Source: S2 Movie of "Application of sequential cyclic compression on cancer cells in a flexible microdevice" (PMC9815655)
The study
The authors grow SKOV-3 human ovarian cancer cells on glass in a microfluidic device. A square PDMS micro-piston hanging from a membrane is pushed onto the cells by gas pressure and lifted off again. Cells around the piston are the uncompressed control.

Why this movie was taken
To follow actin in live cells during loading. Cells carry Actin-GFP (CellLight BacMam; shown in grey), imaged by wide-field fluorescence with focus kept on the glass. Protocol: 1 h of mild cycles (about 15.6 kPa piston contact pressure, 5 min on, 5 min rest at 0 kPa), then steps to about 24, 38 and 128-140 kPa, up to 2 min each. Images were taken at individual stages, so this is not continuous real time. It opens with a title card. Printed text gives the stage; the number at the bottom is probably the step number, not a clock. The yellow dashed square probably marks the piston area; the corner inset appears to be the phase-contrast view. Scale bar 100 µm.

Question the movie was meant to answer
Does the actin-GFP signal or cell shape differ between compressed and rest stages, between pressures, and between cells under and around the piston?

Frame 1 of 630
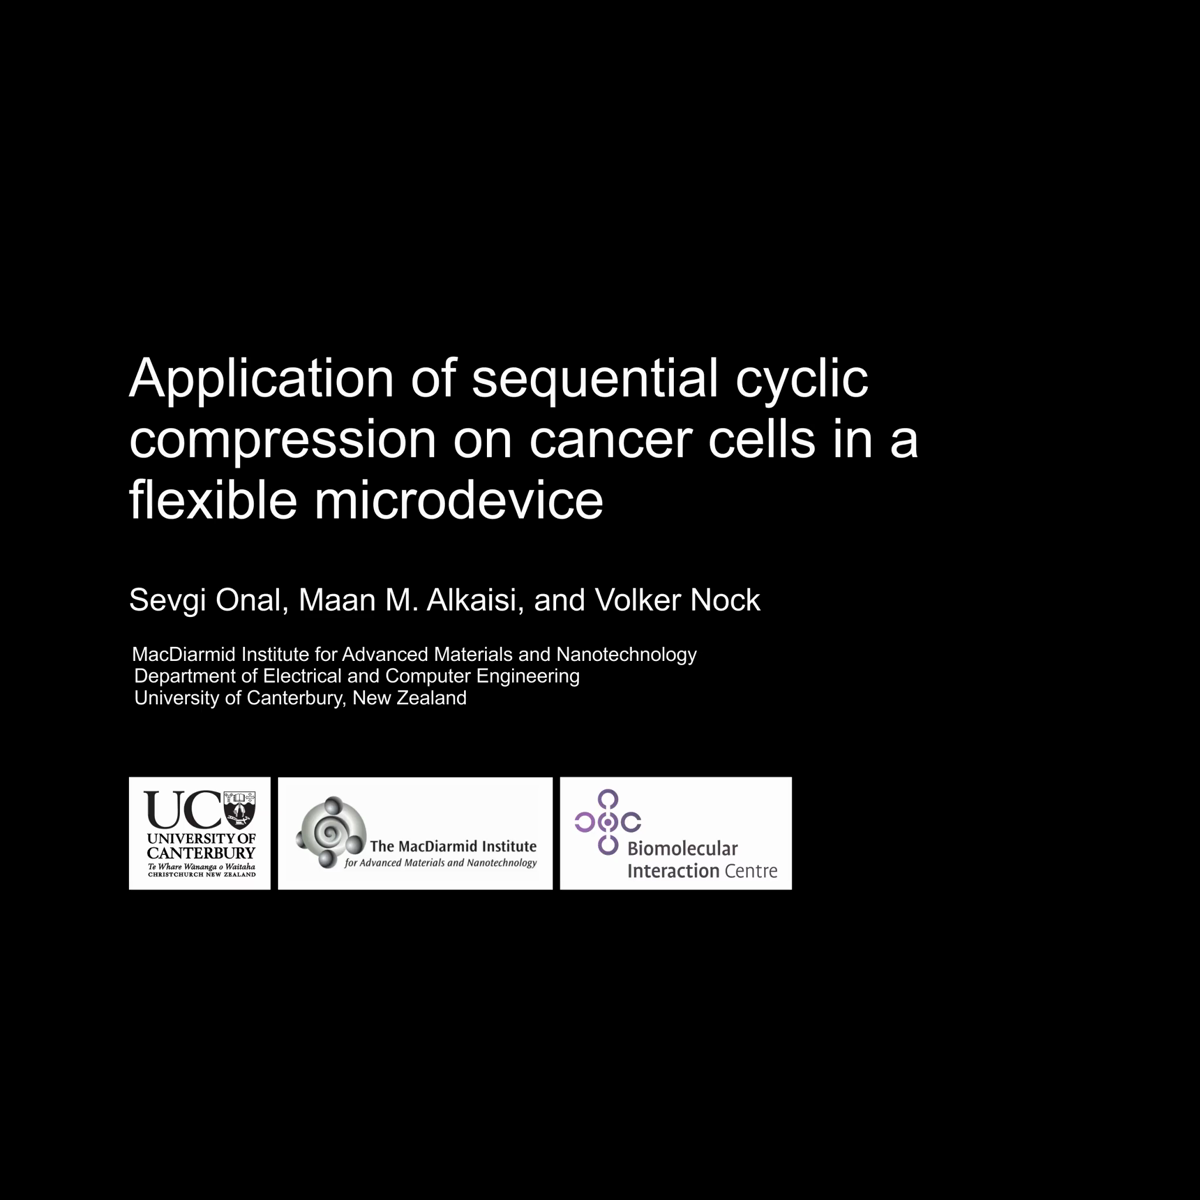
SKOV-3 cells are adherent human ovarian cancer cells, and on glass their shape rests largely on actin. In adherent cells generally, a thin actomyosin cortex under the membrane resists deformation, contractile stress fibres pull on focal adhesions at the base, and branched networks push out lamellipodia. Filaments exchange subunits with a soluble actin pool over seconds to minutes, so the network can yield, break or rebuild within a 5 min load or rest.

Actin-GFP joins both filaments and the soluble pool, so its brightness alone does not measure polymerisation. BacMam delivery also gives each cell a different dose, so each cell is best compared with itself.

The piston squeezes cells from above. Mild cycles test whether the cytoskeleton deforms and recovers; the later steps test where the cortex or membrane fails, which might appear as spreading, blebbing or loss of cytosolic GFP. Flattening could also change the wide-field signal simply by moving actin relative to the focal plane. Neighbours outside the piston control for bleaching and time in the device, though fluid displaced by the piston may reach them too.

This frame is only the title card, so no cell is visible and the resting state of the actin cannot yet be judged.

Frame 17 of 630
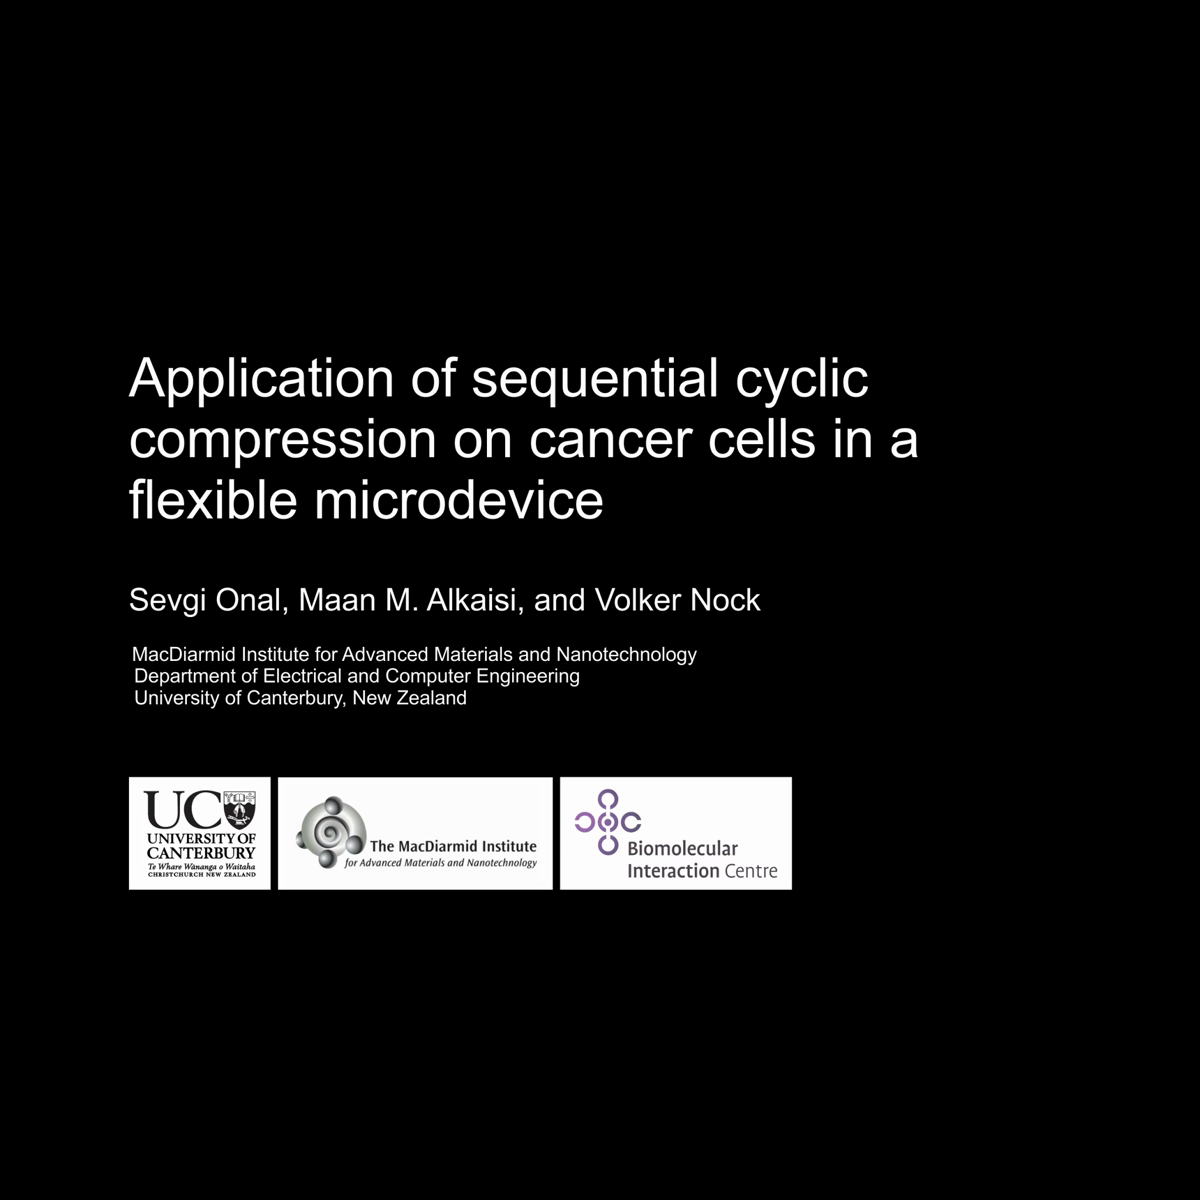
The SKOV-3 cells are still not in view: the title card holds unchanged through this interval, so it gives no evidence about their actin, their shape or their response to load, and no experimental time can be read from it.

The first image of the cells will matter most if it shows them before contact, because each cell's own resting outline and Actin-GFP pattern is the baseline for everything after. If the series instead opens after some mild cycles, the cytoskeleton may already have adapted. In other adherent cells, repeated loading can reinforce stress fibres or fluidise the network within minutes, so a later "rest" image would not necessarily show an unloaded state. Nothing in the earlier note needs correcting.

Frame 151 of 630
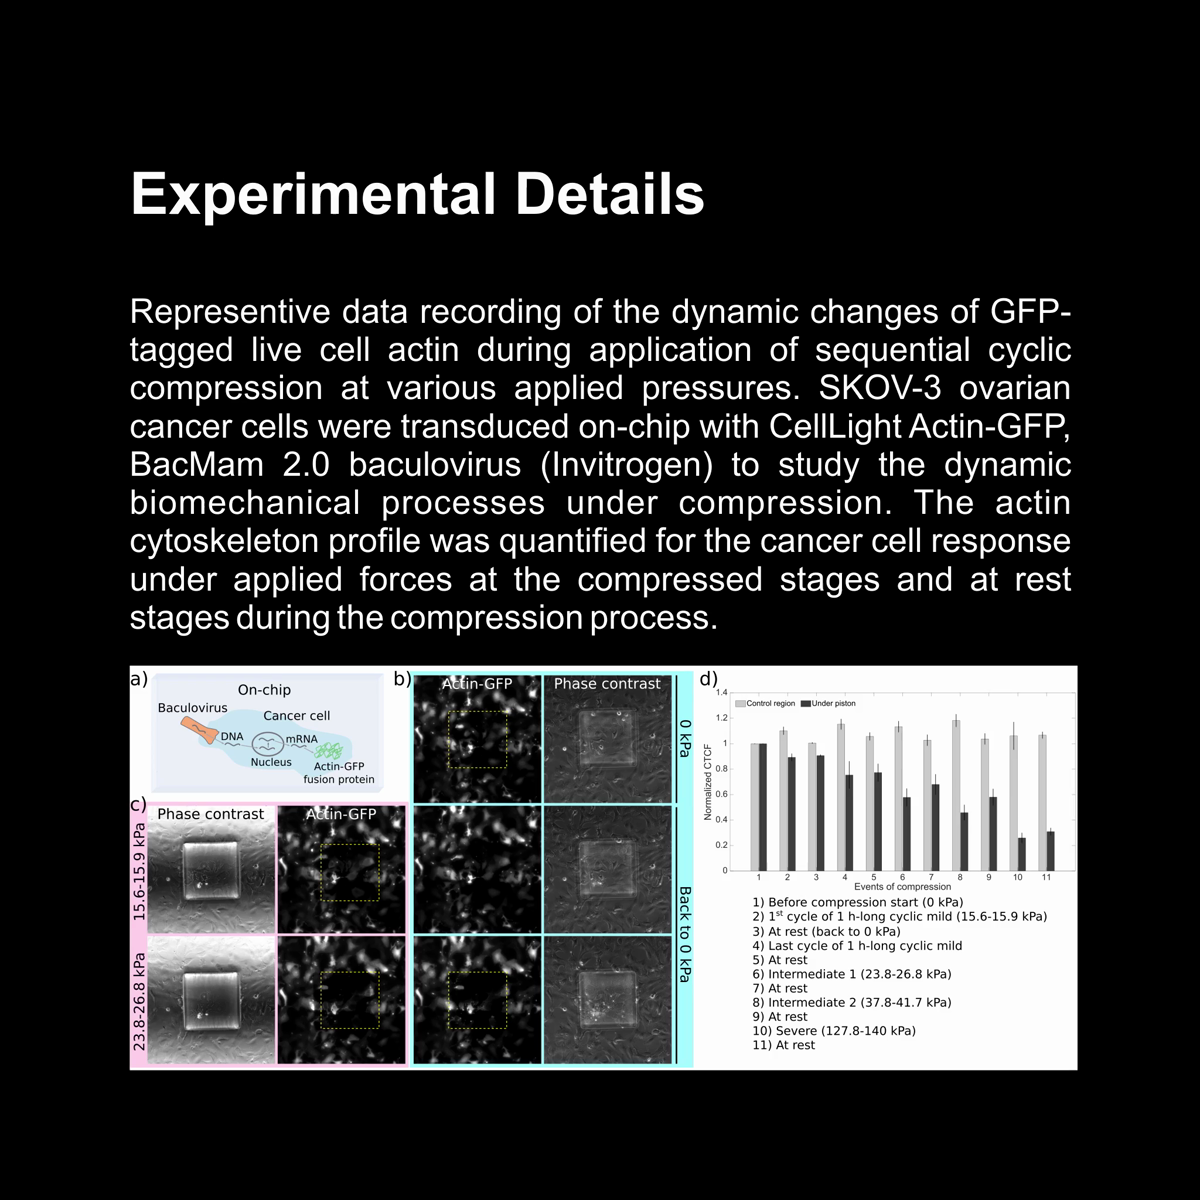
The SKOV-3 cells are not yet followed live; this slide gives the authors' summary. Their graph shows background-corrected Actin-GFP under the piston falling to about 0.9 of its starting value in the first mild cycle, 0.75 by the last, 0.58 and 0.46 at the intermediate loads, and 0.26 at the severe load. Control cells stay at or above 1, which argues against simple bleaching.

Rest restores about 0.1 after each intermediate load, but almost nothing after the mild cycles and only about 0.05 after the severe one. Probably a reversible part (cells regaining height, actin returning to focus or rebuilding) sits on a lasting loss, such as GFP leaking through torn membrane or cells detaching. Whole-cell fluorescence cannot separate these from filament breakdown. Controls brighten slightly during most loads, suggesting an optical or fluid-displacement effect.

Stage 1 precedes compression, so an unloaded baseline exists.

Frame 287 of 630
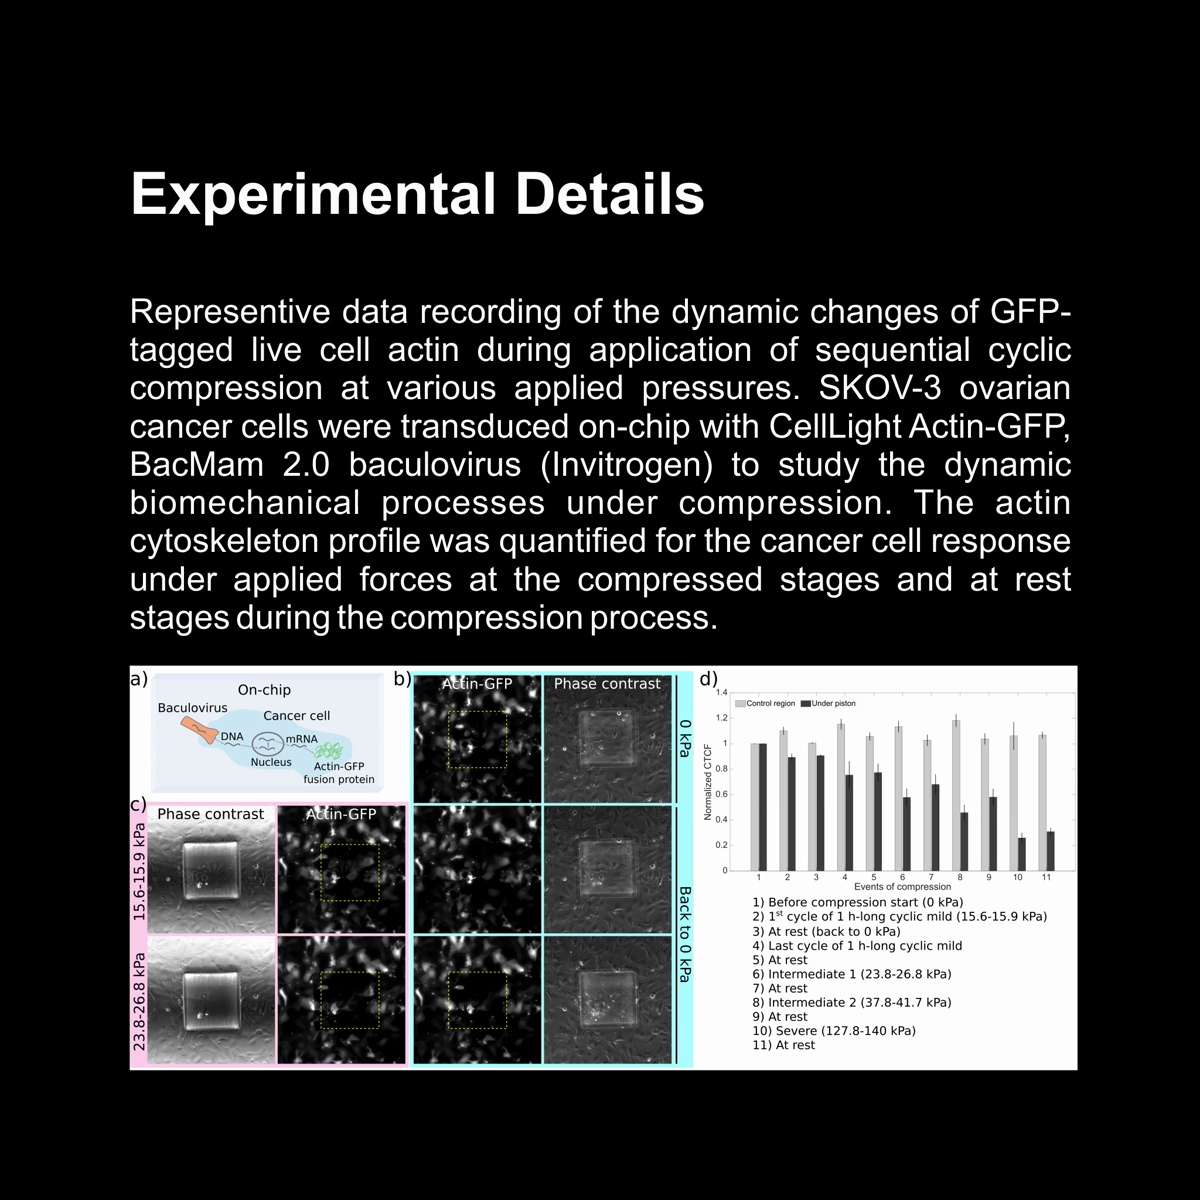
The SKOV-3 cells have no new behaviour to report: the summary slide is unchanged, so this interval represents no experimental time or response to load.

Its small stills do sharpen one point from the last note. Under the piston, the loss of Actin-GFP looks uneven from cell to cell. Several cells that are bright before contact are dim or missing after the 23.8-26.8 kPa load, while a few still shine at the following rest, and many cells outside keep a recognisable pattern. The falling average therefore probably mixes cells that lose most of their signal with cells that survive, rather than a uniform thinning of actin.

In phase contrast at that last rest, bright, clumped material sits under the piston, which could be rounded or damaged cells, or debris. That would favour lasting injury in some cells, but the stills are too small to separate rupture, detachment and filament breakdown.

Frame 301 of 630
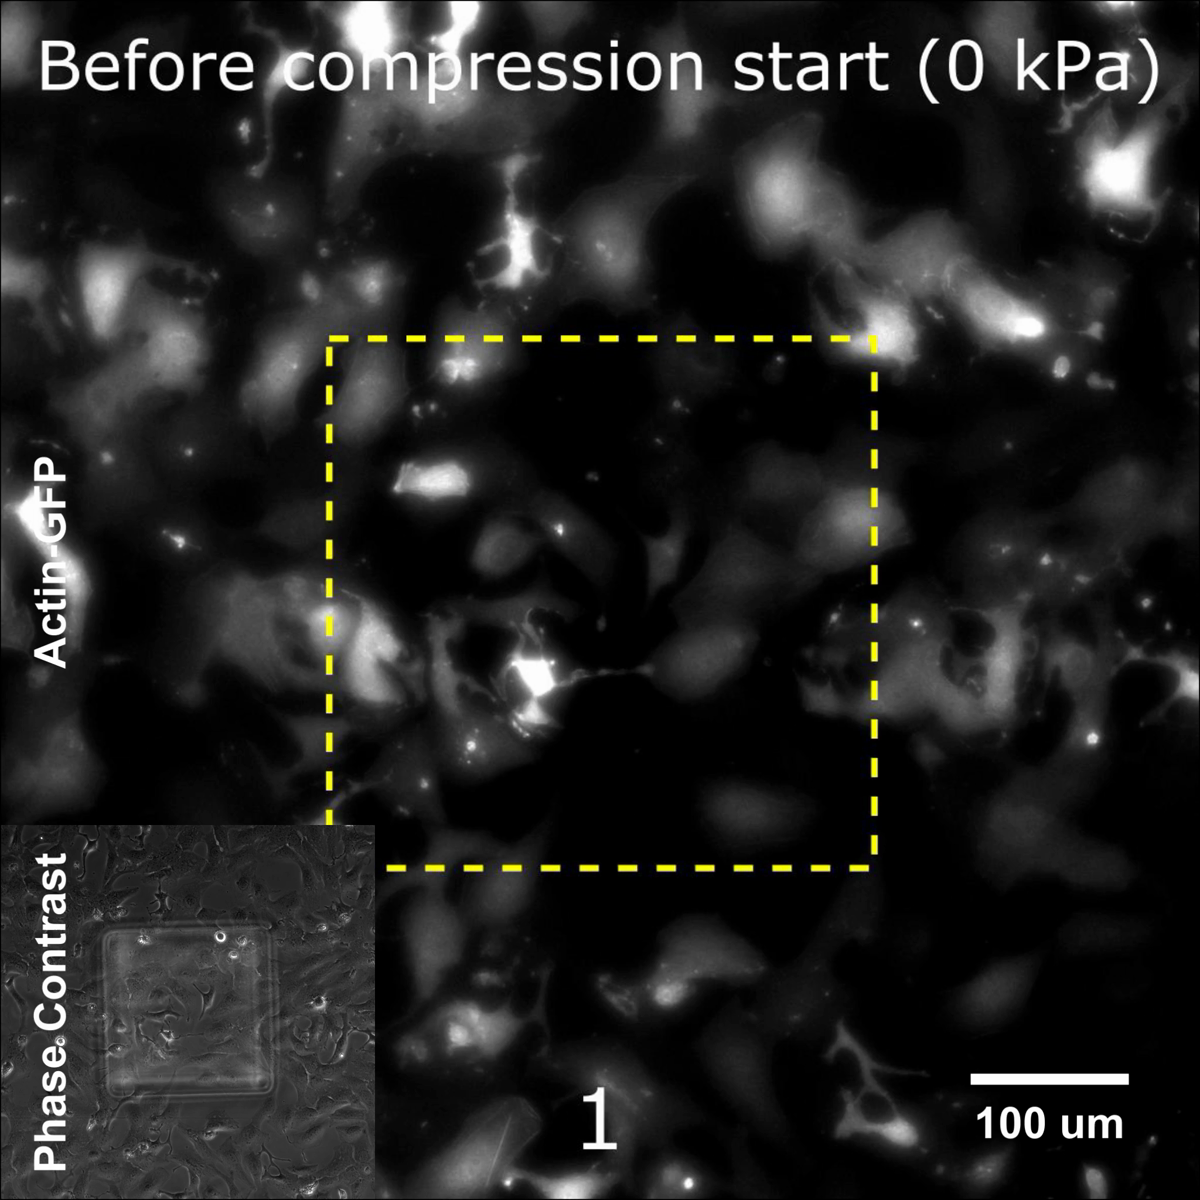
Before any load, the SKOV-3 cells are spread and attached, giving the baseline promised earlier. Actin-GFP is very uneven: phase contrast shows cells across the piston area where the fluorescence is nearly dark, so many probably express little or none and cannot report on their actin.

Most labelled cells glow diffusely, brightest over the thick cell middle, with few resolvable stress fibres. Much of this signal is probably soluble Actin-GFP and out-of-focus cortex, so a later loss could reflect leakage or thinning as readily as filament breakdown.

A few very bright cells look retracted and branched. One under the piston sends a thin process toward an oval neighbour. Similar cells outside show that this shape is not caused by compression; high expression or stress from transduction is possible. Cells crossing the piston edge allow loaded and unloaded parts to be compared.

Phase contrast already shows some bright, rounded bodies under the piston, so only the added material at the later rest can suggest load injury.

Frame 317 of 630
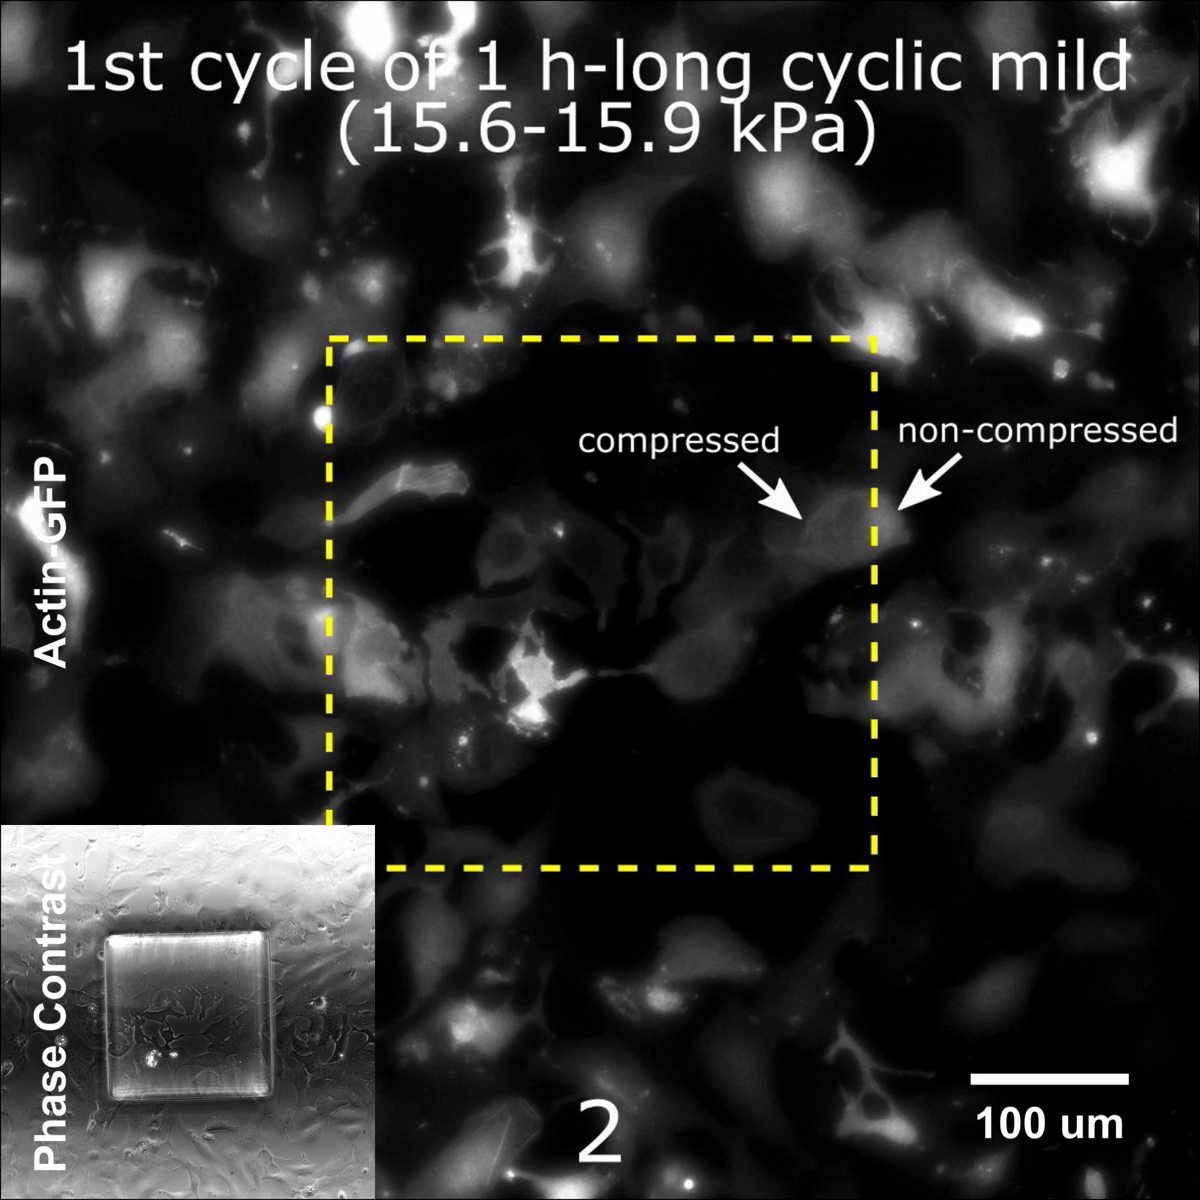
The piston is now squeezing the SKOV-3 cells against the glass, and those beneath it flatten. Their domed, hazy Actin-GFP becomes thinner and dimmer, with crisp lobed margins, while most cells outside keep their pattern. In the labelled cell crossing the right edge, the loaded part dims by about a quarter while the free part brightens more than half, so the brighter side switches. Cytoplasm is probably pushed across the border, and the contrast is not purely loss from the loaded side.

Flattening probably spreads the same actin over more area, so some of this first drop need not be filament breakdown. Several cells show a darker centre, probably the nucleus pressed between piston and glass.

The compact bright cell near the upper left of the piston shows its straight streaks, probably actin bundles, more clearly. It also sends out a smooth tail, roughly 50 µm long, that reaches the edge. A bright line at the tail's base lies where the cell's margin was before load, so the tail is probably cytoplasm squeezed out past a surviving actin-rich margin. The branched cell broadens but stays bright and connected to its neighbour, so no cell shows clear rupture while pressed.

